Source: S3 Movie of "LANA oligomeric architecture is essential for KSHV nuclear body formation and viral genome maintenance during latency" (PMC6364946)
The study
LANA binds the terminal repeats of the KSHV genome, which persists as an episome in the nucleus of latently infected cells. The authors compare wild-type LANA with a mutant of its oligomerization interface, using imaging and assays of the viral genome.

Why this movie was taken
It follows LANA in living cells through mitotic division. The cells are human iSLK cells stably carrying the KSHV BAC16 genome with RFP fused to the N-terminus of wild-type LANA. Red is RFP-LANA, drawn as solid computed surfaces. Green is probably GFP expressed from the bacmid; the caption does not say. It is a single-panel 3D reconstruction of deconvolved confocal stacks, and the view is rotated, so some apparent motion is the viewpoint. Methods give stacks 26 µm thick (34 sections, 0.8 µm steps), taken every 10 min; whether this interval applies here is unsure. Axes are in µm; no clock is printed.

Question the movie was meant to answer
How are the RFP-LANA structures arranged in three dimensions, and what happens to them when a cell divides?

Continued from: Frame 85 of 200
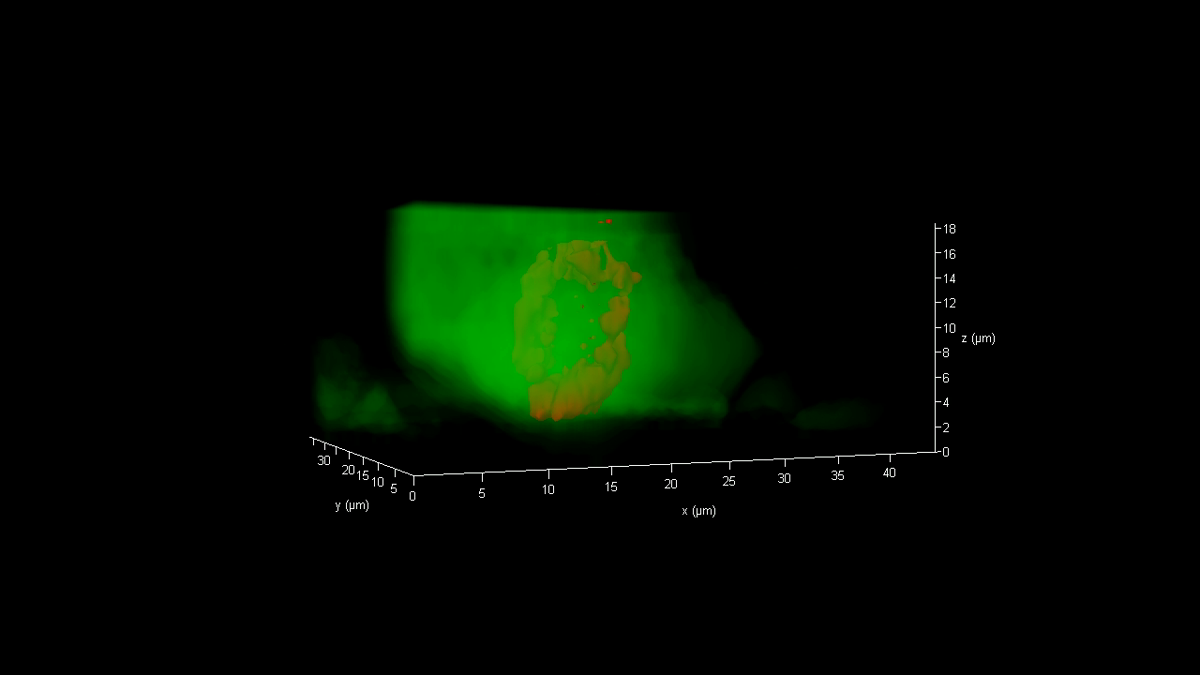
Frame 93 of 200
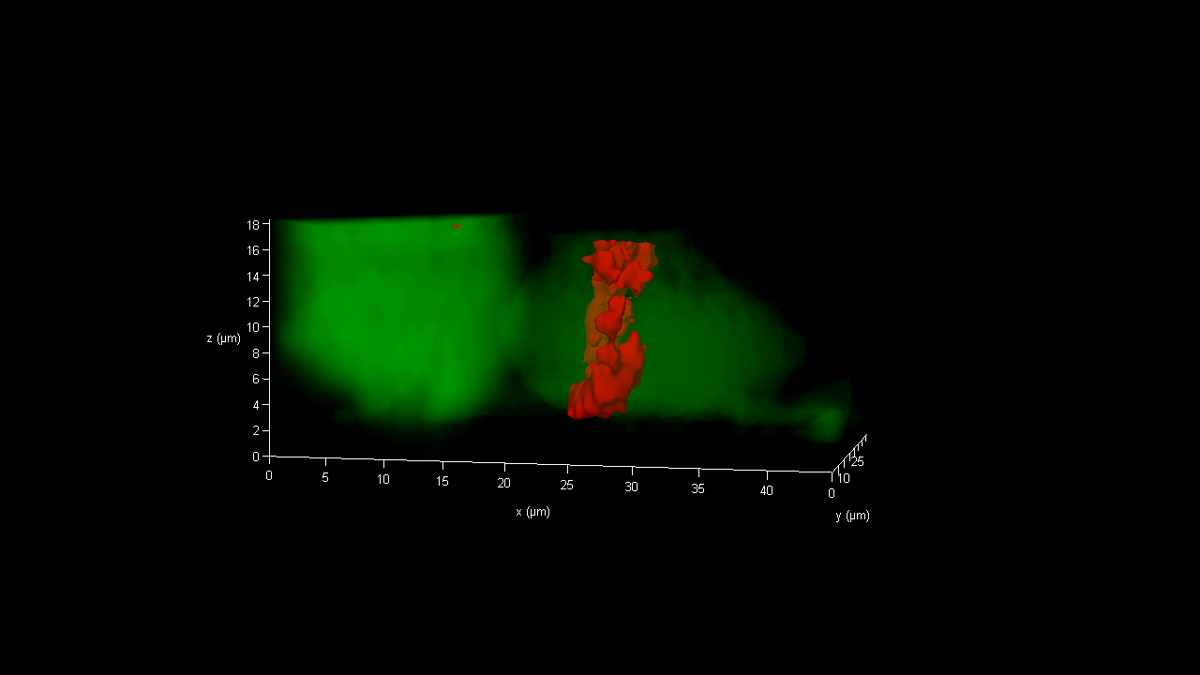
The dividing cell still appears to be in metaphase with no detectable biological change. LANA keeps the same order of masses while the ring narrows to a band about 6 µm wide, as expected for a plate turning edge-on, so this is probably the same time point.

This side view shows LANA crossing a rounded cell, with clearly more cytoplasm away from the neighbour than toward it. If the spindle is centred on the plate, it may be off-centre in the cell, although a tilted view could exaggerate this. No LANA body appears toward either presumed pole. The near arm is broken into separate bodies and the far arm is more continuous, supporting uneven episome loading.

The neighbour now draws clear in projection, taking several specks with it. This confirms that those seen against the hole were its own, and weakens the earlier suggestion of numerous episome clusters inside the ring; a few specks still stay beside the near arm.

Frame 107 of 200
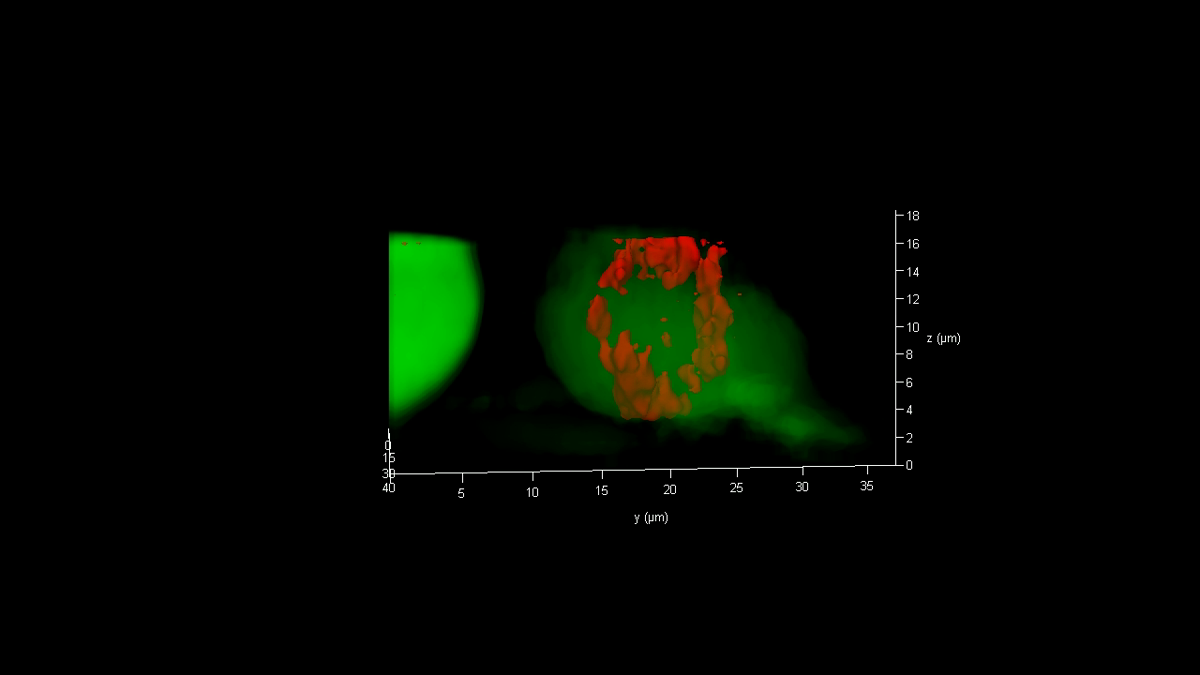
The dividing cell still appears to be in metaphase at the same time point. Its LANA masses keep their order while the edge-on band opens back into a ring about 10 µm wide and 14 µm tall, now viewed from the opposite face. Gaps in the rim show from this side too, so they are probably real and episomes are unevenly loaded around the plate.

With the neighbour out of the line of sight, a few small LANA bodies remain within the hole. These therefore belong to the mitotic cell, so the last note discounted inner bodies too far, though they are few beside the rim. The larger share of cytoplasm now lies in front, dimming much of the ring without any LANA loss.

Clear space separates the two cells above the substrate. The neighbour is widest at mid-height and tapers below, supporting partial rounding. The mitotic cell meets a low, tapering extension near the substrate, possibly a retained adhesion or an underlying flat cell.

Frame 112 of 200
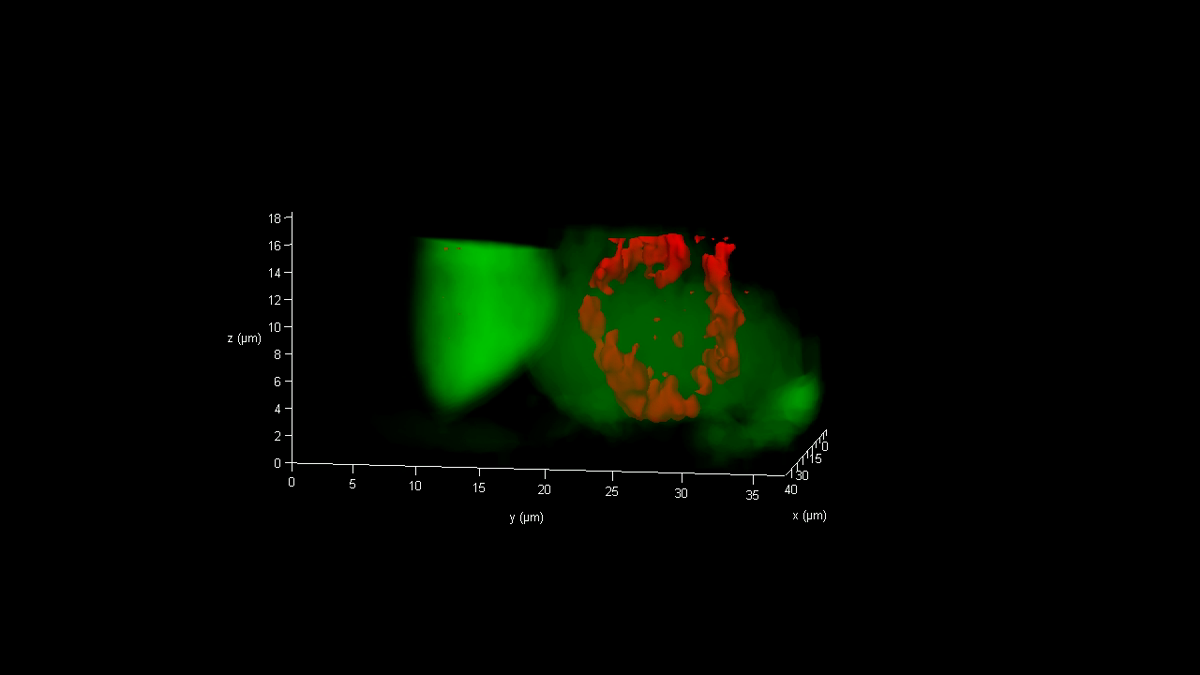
The dividing cell still appears to be in metaphase at the same time point. As the view turns toward face-on, the LANA ring widens from about 10–11 to 12 µm while its height and order of masses hold, as expected for a fixed plate rather than moving chromosomes. The break between the upper arc and the straight arm opens wider, so episomes there are probably sparse or below threshold.

Inside the hole, LANA bodies that nearly overlapped now separate sideways by more than the widening explains, so they lie at different depths along the presumed spindle axis. None stood clear of the plate in the earlier edge-on views, so they probably differ in depth only within its roughly 5 µm thickness, perhaps on different chromosomes near the spindle.

The bright low patch slides away from the ring and ends at the volume's edge. It is probably part of another flat cell, which weakens the retained-adhesion idea. The neighbour's apparent contact is overlap in projection, not approach.

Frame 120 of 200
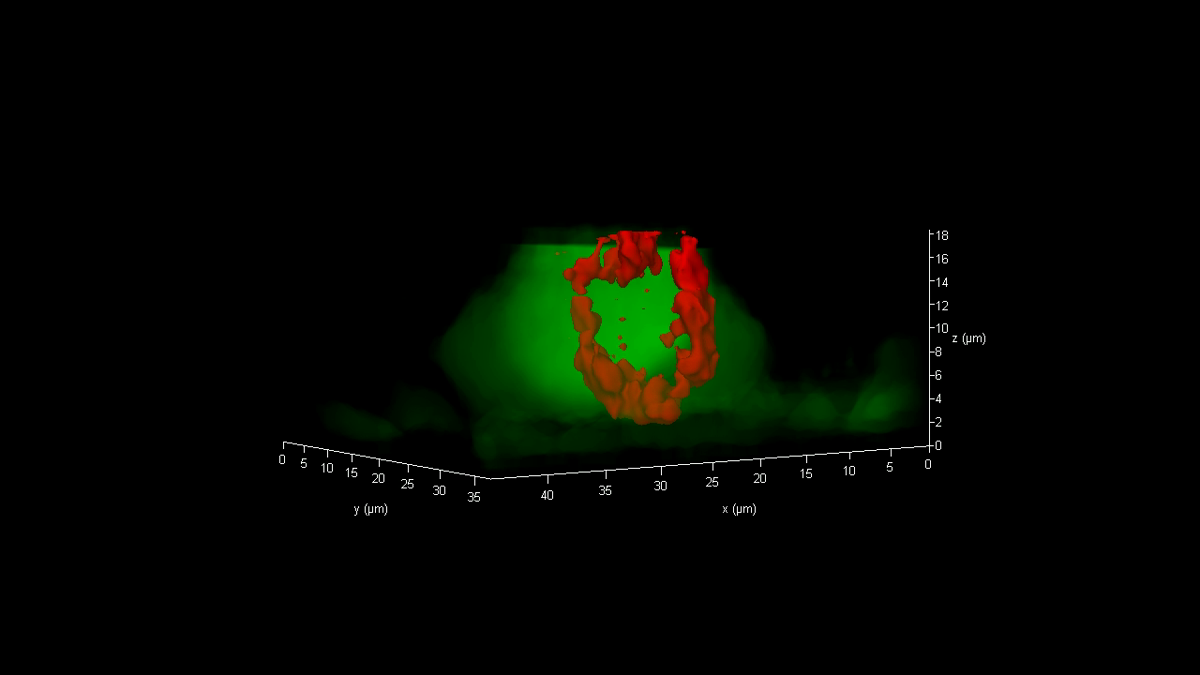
The dividing cell still appears to be in metaphase at the same time point. The LANA ring keeps its height and order of masses, narrowing only from about 12 to 11 µm through a large turn. This fits a thick, fixed plate passing through face-on. The gap beside the straight arm's upper end persists, consistent with patchy episome loading.

The bodies inside the hole spread apart, the largest shifting to overlap the straight arm and the specks toward the opposite arm. That strengthens the case that they lie at different depths. The shift is only about 2 µm, which still fits positions within the plate's roughly 5 µm thickness.

The bright neighbour now lies behind the ring, so its GFP shines through the hole without any fusion. Flanks emerging beside the ring, probably mitotic cytoplasm in part, carry no large LANA cluster, so segregation has not visibly begun.

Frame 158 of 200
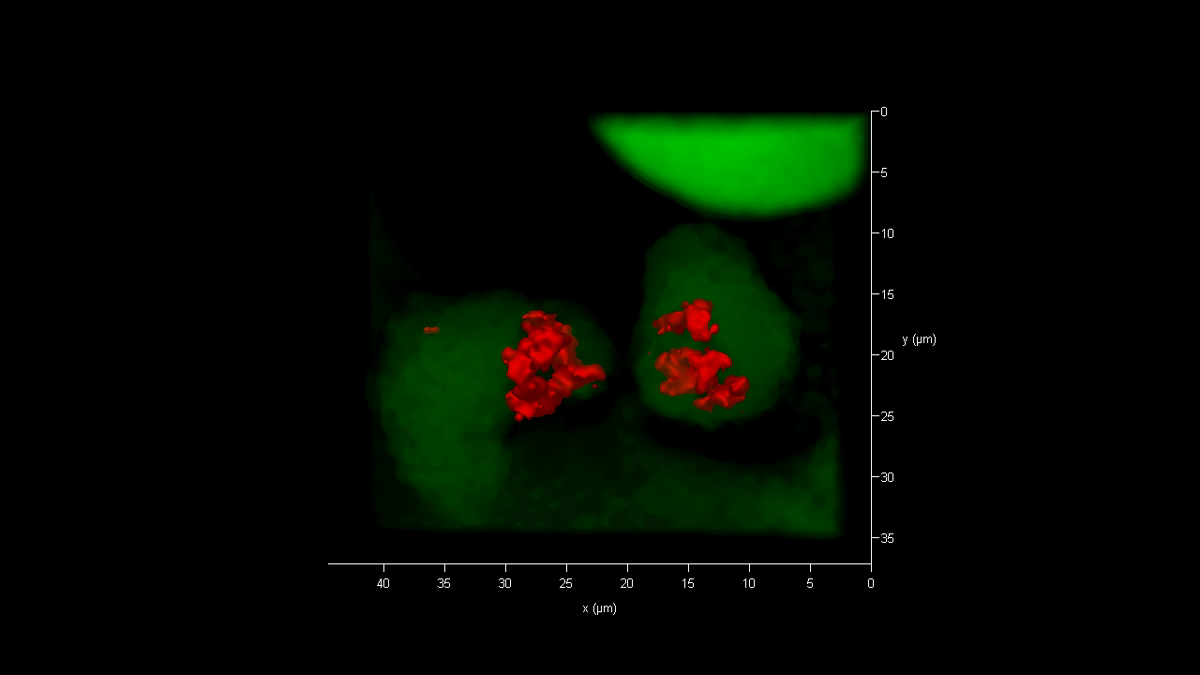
The cell passes through anaphase and divides, and its LANA is now split between two daughters. The metaphase plate first keeps turning at one time point. Then LANA appears as two parallel walls, about 11 µm long and 6–7 µm apart, inside a still round cell with no clear furrow. Two matched sets pulling apart along the old spindle axis are what anaphase looks like if sister chromatids carry tethered episomes with them. Thick LANA bodies still span the space between the walls. They may sit on trailing chromosome arms or be clusters not yet separated, though overlap in depth could contribute.

By the last frame the spans are gone, and each daughter holds a LANA mass about 8–9 µm across, with centres roughly 13 µm apart. They parted parallel to the substrate, supporting the predicted spindle orientation. The two masses cover similar projected areas, about 43 and 37 µm², but depth is hidden from above, so equal sharing is not proven.

A dark gap separates the daughters, so cleavage looks nearly or fully complete, though a thin bridge could be too dim to see. This is probably telophase or early G1. One isolated LANA body lies about 9 µm beyond the compact mass; it may be a stray episome cluster or belong to an underlying flat cell.

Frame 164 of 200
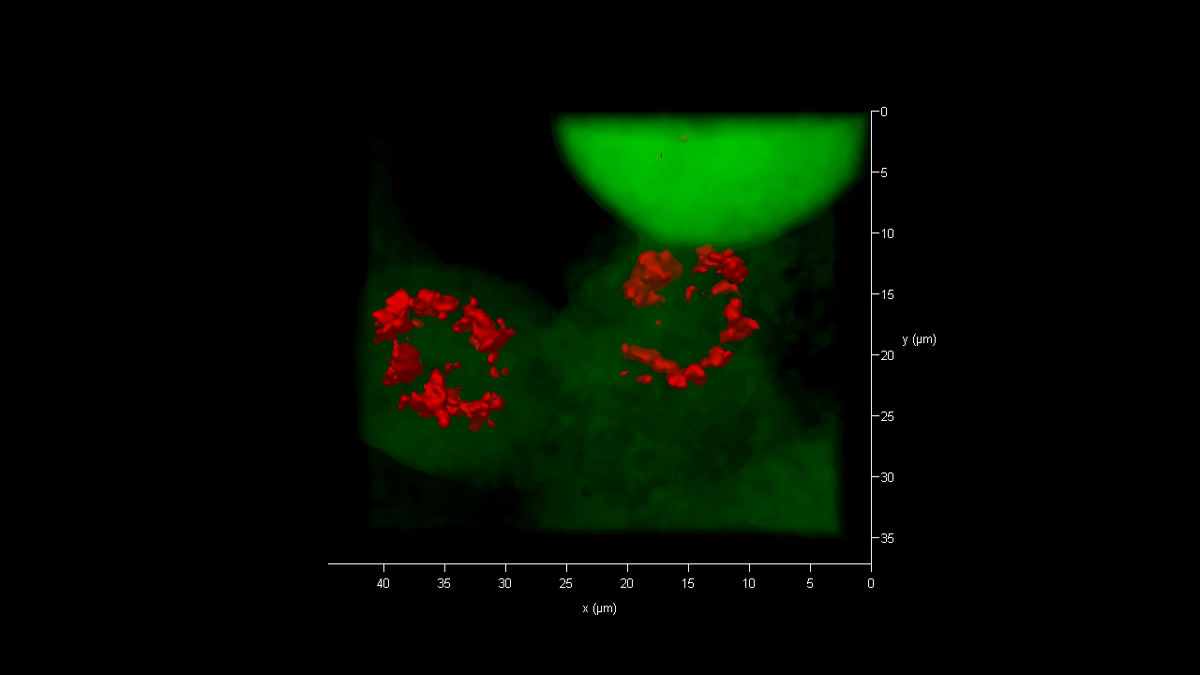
The daughters are leaving mitosis: their cell bodies flatten and spread, and each rebuilds the hollow LANA pattern seen before division. The compact masses open progressively into rings about 11 µm across, smaller than the parent's LANA area, as expected of young early-G1 nuclei.

Envelope re-formation and chromatin decondensation probably carry tethered episomes outward. Alternatively, the upright anaphase rings may have tipped flat as the cells spread, exposing holes already there. Without a chromatin or envelope marker, both remain possible. LANA stays in discrete bodies, and the two rings now look roughly similar in content, which strengthens the case for broadly shared inheritance, although the pieces are patchy and not necessarily equal.

The LANA masses' separation grows from about 13 to 20 µm, mostly because one daughter moves away. Dim cytoplasm fills the former gap, more likely by respreading or overlap than by failed cleavage.

The isolated LANA body vanishes before the nearby ring reaches its position, so it is weak evidence for a stable stray episome.

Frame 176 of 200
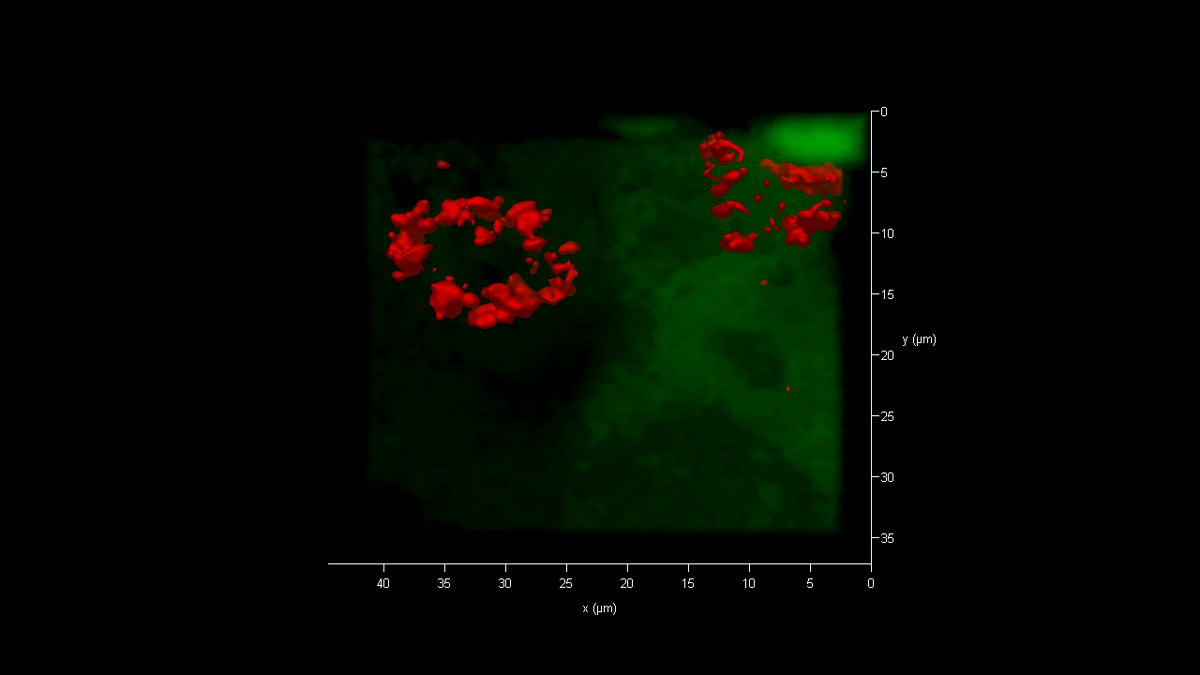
The daughters are settling into interphase. Their rounded outlines dissolve into thin, dim sheets as they spread, and their LANA loops keep moving with the cells. The daughter farther from the bright neighbour drifts partly out of the imaged volume and then back, so its briefly missing bodies were cropped, not lost. Its LANA ring returns larger, about 16 by 10 µm against 11 µm, approaching the parent's area. This growth favours nuclear expansion, probably through chromatin decondensation and nuclear import, over simple tipping of an anaphase ring, though flattening could contribute.

LANA remains in coarse bodies around a sparse centre, so the peripheral pattern persists after division. The sister's loop opens unevenly and breaks into one dense side and scattered smaller groups. It meets the volume's edge here, but the wider companion movie shows the same uneven pattern uncropped, so the scatter is largely real.

The neighbour holds its domed shape, then abruptly gives way to an edge patch with a dimmer one beside it. In the companion movie it is a round ball that splits into two at this step, so the bright neighbour has divided too. A few isolated LANA specks cannot be assigned to a cell.

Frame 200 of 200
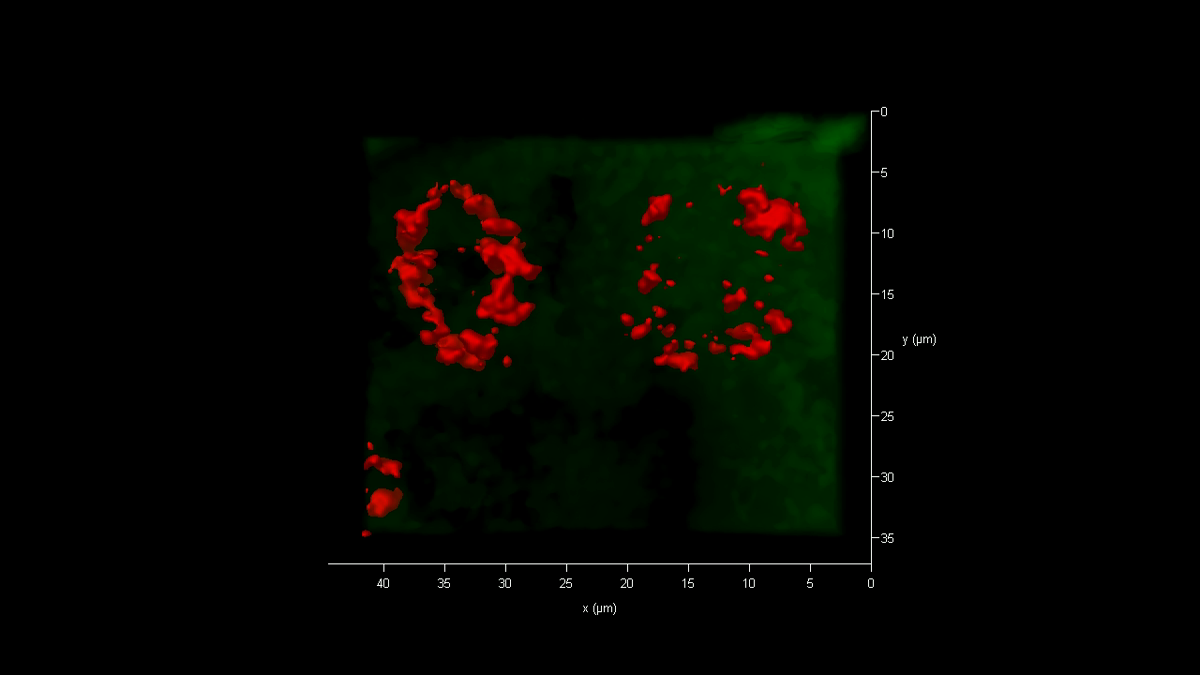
Both daughters are now in interphase, and each keeps its own hollow LANA pattern. The daughter nearer the bright cells drifts partly out of the volume, then returns as a loop about 15 by 15 µm, still with one dense side and scattered small bodies, so cropping does not explain that pattern. Its sister's ring changes from about 16 by 10 to 11 by 15 µm with little gain in area, suggesting nuclear rotation or reshaping rather than further expansion.

With both in view, the sister carries coarse, nearly continuous LANA covering about 1.4 times the projected area of the returning daughter's one large mass and many small bodies. This weakens the earlier impression of similar content: inheritance is shared but perhaps unequal, although clusters may have loosened or fallen below threshold. In B cells, KSHV genomes often travel as clusters that are partitioned randomly (PMC8402831), which could produce such a difference. Coarse aggregates nevertheless persist through division, as expected if oligomerized LANA holds episomes together on chromatin.

The bright domes that swell into the volume and recede are the neighbour's spreading daughters, judging from the wider companion movie, so GFP is not lost. The same movie shows that the LANA bodies at the far edge belong to another infected cell moving nearby.

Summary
KSHV persists as episomes. In other work, LANA binds their terminal repeats and docks on nucleosomes, so viral genomes can ride host chromosomes (PMC4982378). Here RFP-LANA begins as dozens of coarse bodies around a sparse centre, probably the periphery of an interphase nucleus (frame 1). By frame 27 the cell has rounded and LANA has gathered into a metaphase-like band, which tightens at frame 29. From there to frame 155 the cell is held at one time point while the view turns and comes back. LANA proves to be an upright, uneven ring about 12 µm wide, 14 µm tall and 5 µm thick, probably following chromosome arms around the spindle. At frame 156 anaphase appears: two parallel LANA walls 6–7 µm apart, with LANA still spanning between them. By frame 158 two daughters each hold a separate LANA mass. By frame 164 both are spreading and their LANA has opened into loops. At frame 200 both have hollow, interphase-like patterns. No clock is printed. The movie holds about 35 distinct time points, roughly six hours if the 10 min interval applies, with metaphase, anaphase and separated daughters on three consecutive ones.

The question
The movie answers it largely. The three-dimensional arrangement is clear: LANA forms discrete bodies mostly around the nuclear periphery (frame 1), then a flat, patchy metaphase ring, seen edge-on at frame 60 and open at frames 85 and 120. The top of the ring reaches the volume's ceiling, so some LANA may be missing. Its fate is also clear: LANA aggregates persist through mitosis, part as two matched sets in anaphase (frame 156), reach both daughters (frame 158) and return to hollow patterns (frames 164–200). Attachment to chromosomes, equality of sharing and the integrity of individual bodies remain unproven, without DNA or episome markers, and anaphase is caught at only one time point. Wild-type cells alone cannot show that oligomerization is required.

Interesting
First, the metaphase ring is uneven, with gaps that recur from several angles (frames 85–120). Episomes may cluster on some chromosomes or regions. I am fairly sure of the patchiness but unsure of its cause, since thresholding could contribute. DNA, centromere and terminal-repeat labels would test this.

Second, LANA is still continuous between the separating walls in anaphase (frame 156), and the daughters look different at frame 200: one has coarse, nearly continuous LANA covering about 1.4 times the projected area of the other's one large mass and many small bodies. Clustered episomes may separate late and segregate unequally; in B cells, KSHV genomes often form clusters that are partitioned randomly (PMC8402831). Alternatively, the spans are trailing arms or overlap in depth, and aggregates loosen after division. Confidence is low to moderate, as threshold and projection interfere. Whole-volume intensity and genome counts in many daughter pairs would distinguish these.

Third, both daughters rebuild the hollow pattern, and other infected cells in the companion wider-field movie also have it before and after dividing. LANA may remain on particular chromosome territories, or be excluded from the nuclear centre, perhaps by nucleoli. The recurrence is fairly certain, but the explanation is speculative. Lamin, nucleolar and chromatin markers, compared between wild-type and interface-mutant LANA, would test it.

